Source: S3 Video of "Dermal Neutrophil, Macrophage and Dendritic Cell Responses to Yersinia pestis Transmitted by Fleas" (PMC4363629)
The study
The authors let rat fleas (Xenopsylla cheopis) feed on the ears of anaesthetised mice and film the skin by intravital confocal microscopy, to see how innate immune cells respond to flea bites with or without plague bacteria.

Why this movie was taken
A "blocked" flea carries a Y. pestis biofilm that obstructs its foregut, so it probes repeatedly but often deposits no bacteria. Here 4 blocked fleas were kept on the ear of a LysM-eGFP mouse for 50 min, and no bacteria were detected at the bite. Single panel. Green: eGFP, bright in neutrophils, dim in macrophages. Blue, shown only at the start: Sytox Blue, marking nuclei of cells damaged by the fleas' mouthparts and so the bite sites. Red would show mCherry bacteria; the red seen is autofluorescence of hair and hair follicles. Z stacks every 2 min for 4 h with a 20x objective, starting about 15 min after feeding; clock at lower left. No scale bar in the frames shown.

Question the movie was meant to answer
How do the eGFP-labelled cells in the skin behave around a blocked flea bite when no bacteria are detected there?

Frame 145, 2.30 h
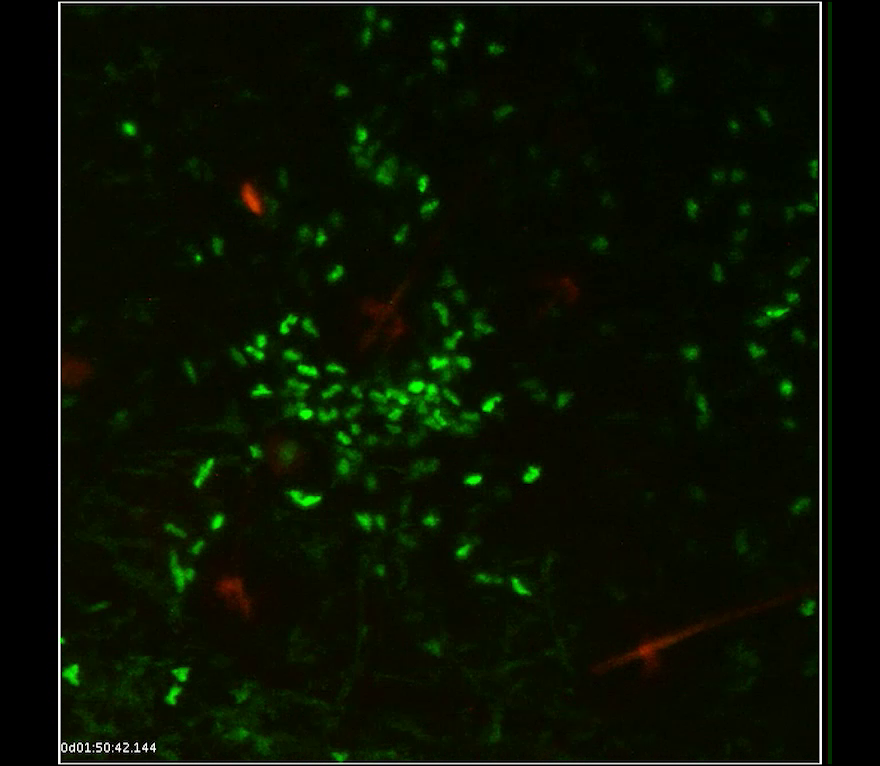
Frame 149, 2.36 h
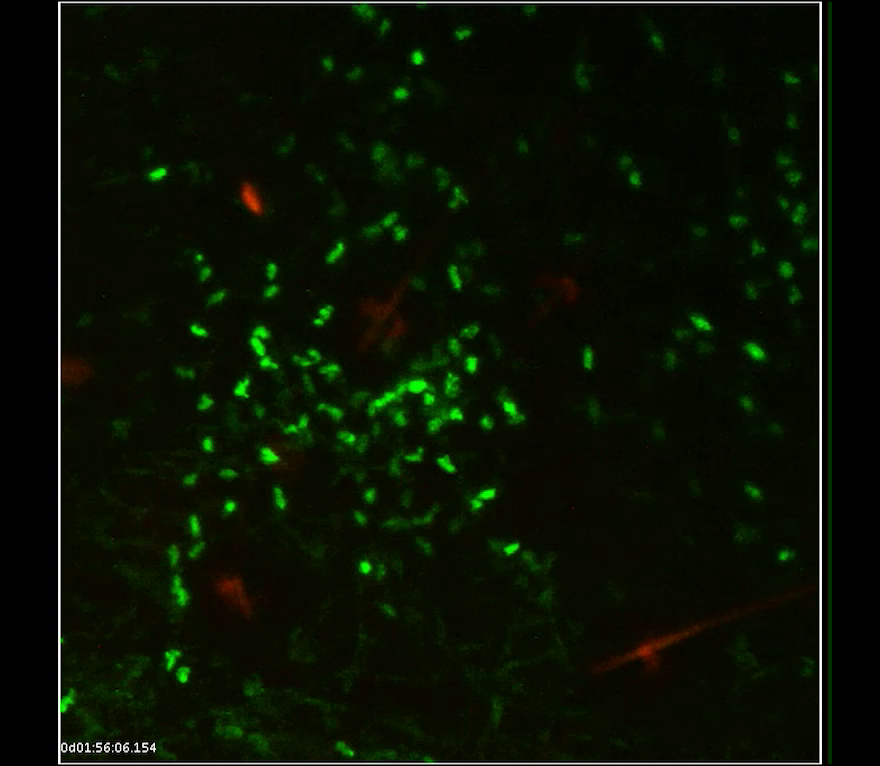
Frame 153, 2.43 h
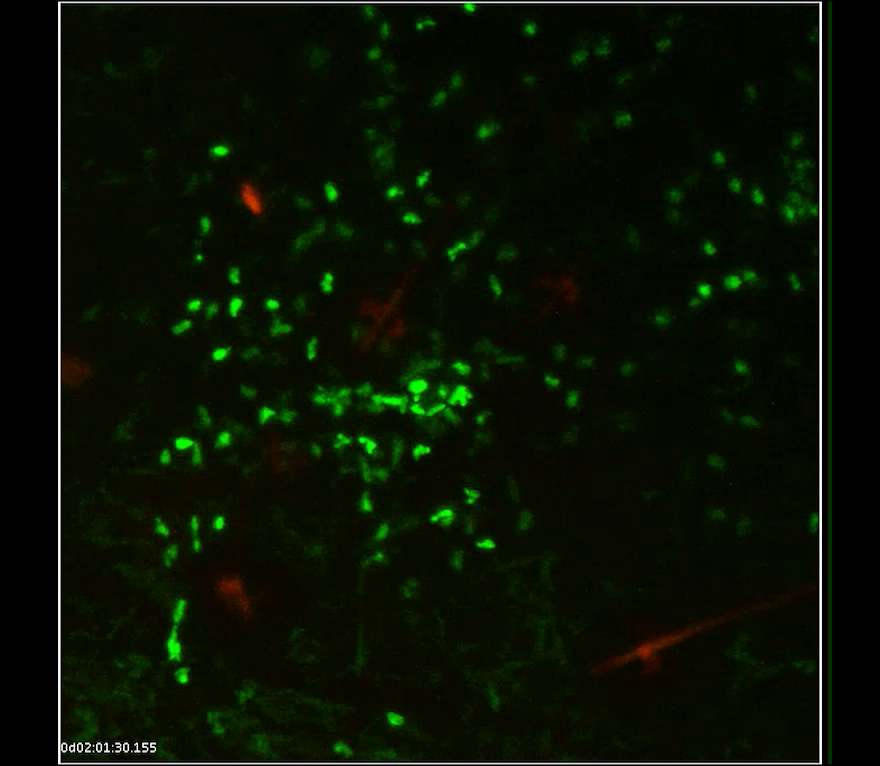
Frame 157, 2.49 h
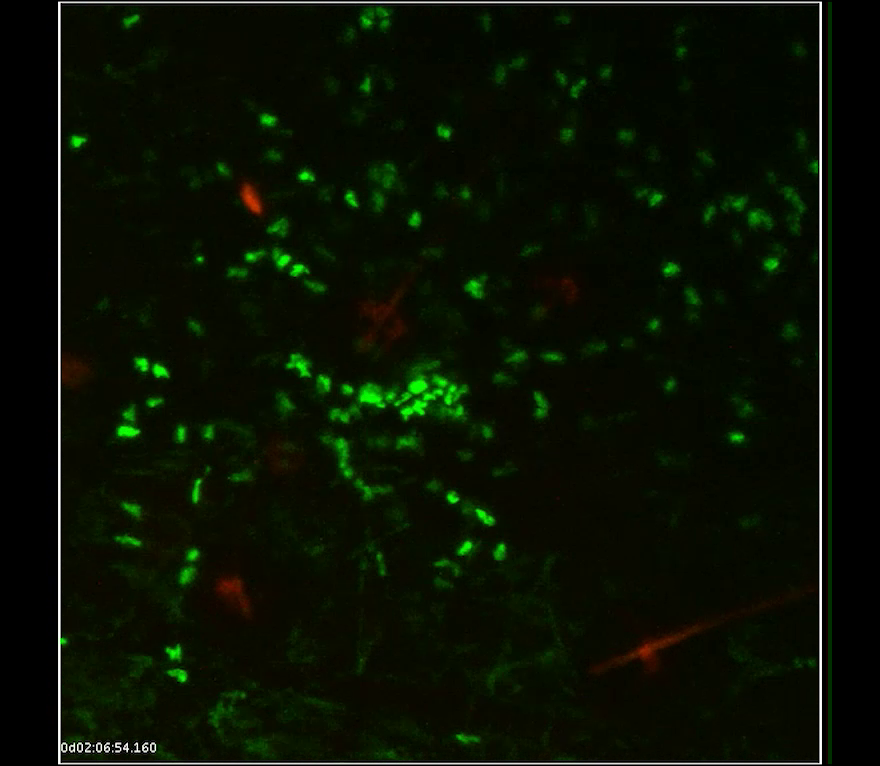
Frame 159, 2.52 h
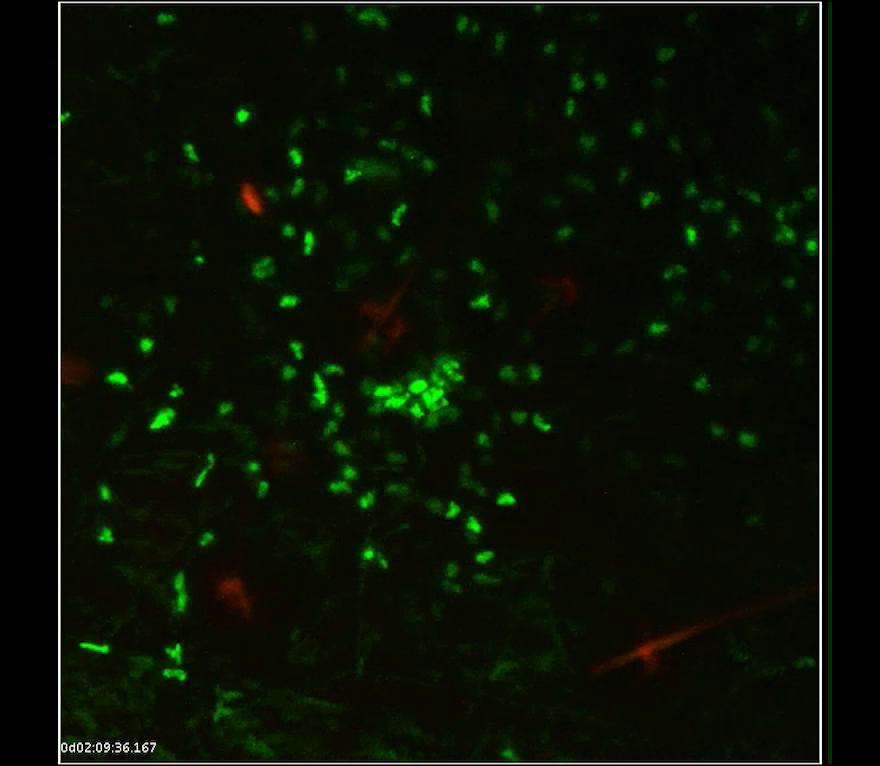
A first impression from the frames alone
Clustering is reversible for about an hour, then commits abruptly. Seen: neutrophils gather around one fixed cell at about 122-132 min, loosen by 140 min, regroup at 143-157 min and spread into arms at about 165 min. By 175 min they form a continuous mass that never disperses again. Known: swarming uses LTB4 relay with positive feedback. Inference: the repeated loose gatherings look like sub-threshold attempts around one nucleus, followed by a switch once local cell number, a death event or relay strength passes a threshold. This differs from steady accumulation. The loose phases could also be random traffic across an adhesive spot.

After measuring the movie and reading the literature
One parked cell precedes a sudden swarm
In one movie of one flea bite in mouse ear skin, a very bright neutrophil-like cell stopped and stayed put for about 80 minutes while others came and went; the still core around it grew with little retreat, then roughly tripled within about 11 minutes and did not disperse before the movie ended.

Neutrophils entering damaged tissue may wander, gather briefly, or build a lasting swarm. The first reader proposed that here they gathered reversibly for an hour and then committed abruptly. This is one event at one bite, and no causal test can be run on it.

At about 84 min a bright object parks a few pixels from Sytox-marked damaged cells and stays within 1-2 px until 135 min, apart from stacks where a passing cell merges with it. Other neutrophils stream past. Bright area within 40 px goes 2116, 1349, 2359, 1574 px at 130, 140, 159 and 165 min, so loosening and regrouping are real.

That area mixes two things. The still core grows from one-cell size with 4-22% retreat at strict thresholds, though 40-52% at a loose one. The exchanging halo does most of the reversing, by an amount within control-site scatter after density scaling. Persistence of bright pixels rises, unevenly, from 0.15 to 0.49 before the burst. In favour of the reader, the halo does loosen less after the burst (55% to 19%).

The core jump is clear: 503 to 1433 px from 165 to 173 min, then a plateau, with the same timing in 12 of 12 settings. Total bright area does not require a step, and over the whole 86-240 min neither area nor summed intensity favours one. Saturation and projection prevent cell counts. I found no inward motion beyond chance, and my suggestion that the burst is compaction of nearby cells did not survive a wider test.

Other movies narrow the claim. S5, with bacteria, loses a small cluster and later condenses quickly, but without a parked cell. Cores in S1, S2 and S5 retreat. S2 reached a persistent patch of about the size S3 had just before its burst, then shrank, so size alone does not commit a cluster. S4 forms no mass and S6 cannot be tested.

The paper gives endpoint images and whole-movie scores, not these dynamics. The biology is known: in zebrafish wounds a pioneer neutrophil stops, rounds and becomes the swarm centre, and other clusters dissolve and re-form; a clustering threshold is already cited. LTB4 relay, death of the parked cell, its causal role and a threshold are untested here. I judge this a single mouse flea-bite example of known pioneer-centred swarming, of modest interest.

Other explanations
1. Reader's version: reversible sub-threshold attempts, then a switch; about 20%. For: area swings about 40%; core jumps; halo loosening falls from 55% to 19% after the burst; S5 loses a small cluster before its mass. Against: halo swings are within control-site scatter, the S3 core does not reset at strict thresholds, and persistence was already higher before the burst. A size threshold alone is not enough across sites: S2's persistent patch reached about 600-690 px, like S3's 630-732 px just before its burst, yet shrank to about 200 (all videos but S7 share magnification). S2's patch is an early linear aggregate, so it is an imperfect match.
2. Random traffic over an adhesive spot with steady capture; about 10%. For: straight-line fit of area ties, inward bias absent. Against: the core jump.
3. Display or projection artefact; about 5%. For: saturation and merging can exaggerate a jump. Against: hair brightness and position steady, far field does not follow the halo (r = -0.04), timing threshold-independent.
4. Undetected bacteria or bacterial products as trigger: raised by the authors, compatible with 1-2 and the best explanation, untested.

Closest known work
PMC8298094 (Isles 2021; opened, passages) is nearest. Same: a single pioneer neutrophil stops, rounds, stays still and becomes the centre of a persistent swarm; initiation averages 36 +/- 7 min; transient clusters form, dissipate and re-form. Differs: zebrafish tail wound; transient and persistent swarms are classed by larva. Left as new: only the setting (mouse skin, flea bite) and both behaviours at one site, core versus halo, n = 1.
PMC7372224 (Poplimont 2020; opened, passages): clusters of pioneer cells on necrotic tissue drive growth, and it cites earlier work in which a critical threshold of initial clustering correlates with swarming. Differs: zebrafish, calcium/Cx43. The reader's threshold idea is therefore in print.
Not opened: Lämmermann 2013, Chtanova 2008, Ng 2011, Uderhardt 2019 (known through the above); PMC9038224 and PMC7660907 (search results only).

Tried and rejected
Burst as compaction of nearby cells: 3 of 54 windows show the pattern and it depends on the end stack; dropped. Directed inward motion: within random-centre range. Step in total bright area: ties a line or loses to a smooth curve. Ratchet as a general rule: S1, S2, S5 retreat. Parked-cell nucleus in S5: not found. Focus or exposure cause: not supported.

